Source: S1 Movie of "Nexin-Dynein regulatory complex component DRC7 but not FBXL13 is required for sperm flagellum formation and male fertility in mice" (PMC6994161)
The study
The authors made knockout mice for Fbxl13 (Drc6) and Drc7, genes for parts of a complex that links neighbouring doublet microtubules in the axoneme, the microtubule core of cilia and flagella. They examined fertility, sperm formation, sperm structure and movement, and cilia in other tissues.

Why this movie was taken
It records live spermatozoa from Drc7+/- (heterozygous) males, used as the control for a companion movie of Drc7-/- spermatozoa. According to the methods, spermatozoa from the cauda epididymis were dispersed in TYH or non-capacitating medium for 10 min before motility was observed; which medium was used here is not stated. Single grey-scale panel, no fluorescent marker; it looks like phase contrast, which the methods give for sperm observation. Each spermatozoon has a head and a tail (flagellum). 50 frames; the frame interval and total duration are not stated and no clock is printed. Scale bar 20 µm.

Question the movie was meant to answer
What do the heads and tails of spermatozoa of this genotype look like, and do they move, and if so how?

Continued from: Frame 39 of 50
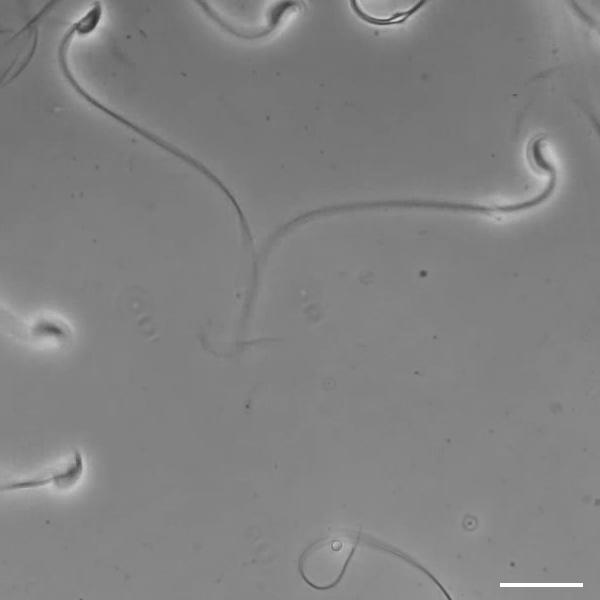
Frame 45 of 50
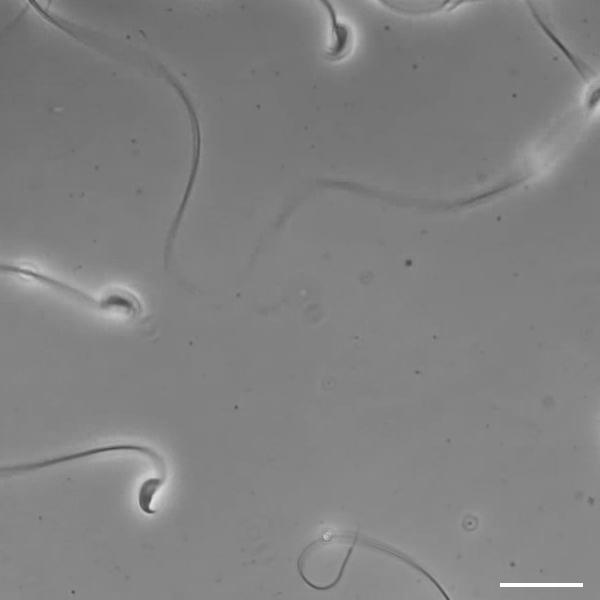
The two spermatozoa that entered at the left edge now swim fully into view, so forward propulsion is shared by several cells carrying one intact Drc7 allele. Their heads gain about 18 and 20 µm, and the head that came in at the top edge gains about 16 µm. The upper left cell repeats its deep neck bend after three frames, about 8 µm farther on; the lower cell has a less regular rhythm and its head changes profile, probably by rolling or tilting.

In both, and in the right-hand swimmer, the deep neck bend curves opposite to the head's hook, giving an S-shape. Other work calls this an anti-hook bend (PMC4440731); here it suggests that dynein activity favours one side of the axoneme near the base.

The right-hand swimmer's beat is less regular than before: its hook returns after two frames instead of three, so its rhythm varies or sampling slips against the beat. It still progresses to the edge, where another cell overlaps it. The upper-left swimmer's head leaves the field, its tail following. The looped tail keeps its shape.

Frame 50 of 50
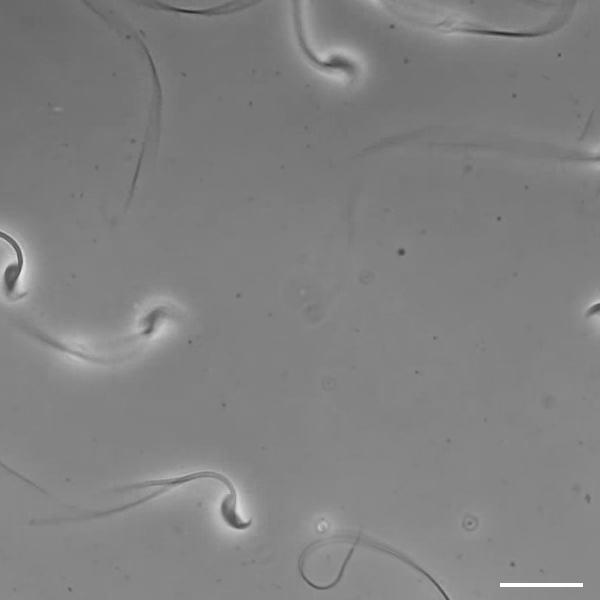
The spermatozoa go on turning dynein-driven bending into forward travel to the end of the movie, with uneven thrust between cells. The lower left swimmer gains about 20 µm, mostly in jumps of 5-10 µm, two of them as its neck bend unwinds. Its head nearly stalls when the bend re-forms, as expected of an asymmetric beat. The upper one repeats its deep bend after three frames, as before, but gains only about 3-6 µm per cycle, depending on the phase compared, instead of about 8, so a steady rhythm need not give steady progress.

A third head enters at the left edge with the same S-shaped anti-hook posture, but so far it swings more than it advances. The lower cell's tail finally looks forked, probably one flagellum caught in two positions or crossing another, since earlier it was single.

The looped tail keeps its shape throughout, having crept only about 2 µm. One Drc7 copy thus supports well-formed tails and progressive swimming in most cells seen here; true beat frequency and speed remain unknown, and normality would need wild-type cells.

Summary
These spermatozoa swim because dyneins slide doublet microtubules along a roughly 100 µm flagellum, and links between the doublets help turn that sliding into alternating bends. Those molecular steps come from other work; the movie shows the bends. Tails reverse curvature at frames 1-4, and bends travel from the neck toward the tip. Most cells make headway from the start: by frame 13 the uppermost cell has gained about 66 µm and the lower one about 40 µm, with head swings of up to about 15 µm per step superimposed. The uppermost then stalls at the field edge. The central cell is the exception: until about frame 19 it mostly pivots around a nearly fixed hook tip, then it moves off. New cells swim in from the edges through frame 50.

The looped tail keeps its shape and creeps about 2 µm; it is probably stuck, so it cannot exclude drift. Two free particles each shift about 23 µm over the movie in nearly the same direction, suggesting a weak common current. Swimmers outpace it, in several directions.

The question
The movie answers it clearly for these cells. Drc7+/- spermatozoa have compact, hooked heads and long, smooth tails (frames 1, 13, 28), and most beat with large alternating bends (frames 3-15). Several swim head first: between frames 1 and 28 the lower cell travels roughly 85 µm and the central one about 50 µm, far more than the free particles drift. Cells entering at the left (frames 39-50) advance against that drift. One looped tail appears immotile. In the companion movie, the two Drc7-/- spermatozoa in view have short, coiled tails and show no movement.

The movie only partly answers how well they move. The time scale is unknown, missed beats may hide the true frequency, few cells are seen, and there are no wild-type cells.

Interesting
1. Deep neck bends repeatedly curve opposite to the head's hook (frames 18, 28, 49). In mouse sperm, dominant bends of this anti-hook kind can be induced by thimerosal, thought to release stored calcium (PMC4440731). The posture is clear, but the cause here is a guess. High-speed curvature tracking in wild-type and Drc7+/- sperm, with medium and calcium controlled, would test it.

2. The central cell pivots near its hook tip, then advances (frames 4-23). The hook region may be locally adhesive, with beating helping to break the bond, a possible parallel to release from the oviduct. Very few epididymal mouse sperm stuck to glass in one study (PMC4440731), so this may be an unusual cell. Coated versus uncoated glass, then oviduct epithelium, would test it.

3. One flagellum appears to swim without a head. Its thick near end is bare (frames 1, 2, 8, 11), bends still pass along it, and it leaves the field near-end first, that end having moved about 36 µm by frame 11. The tail seems to carry enough machinery and fuel to beat alone. Breakage during dispersal is a likely origin, but one tail cannot exclude an effect of genotype. Counting headless tails with a nuclear stain, in wild-type and Drc7+/- sperm, would test it.

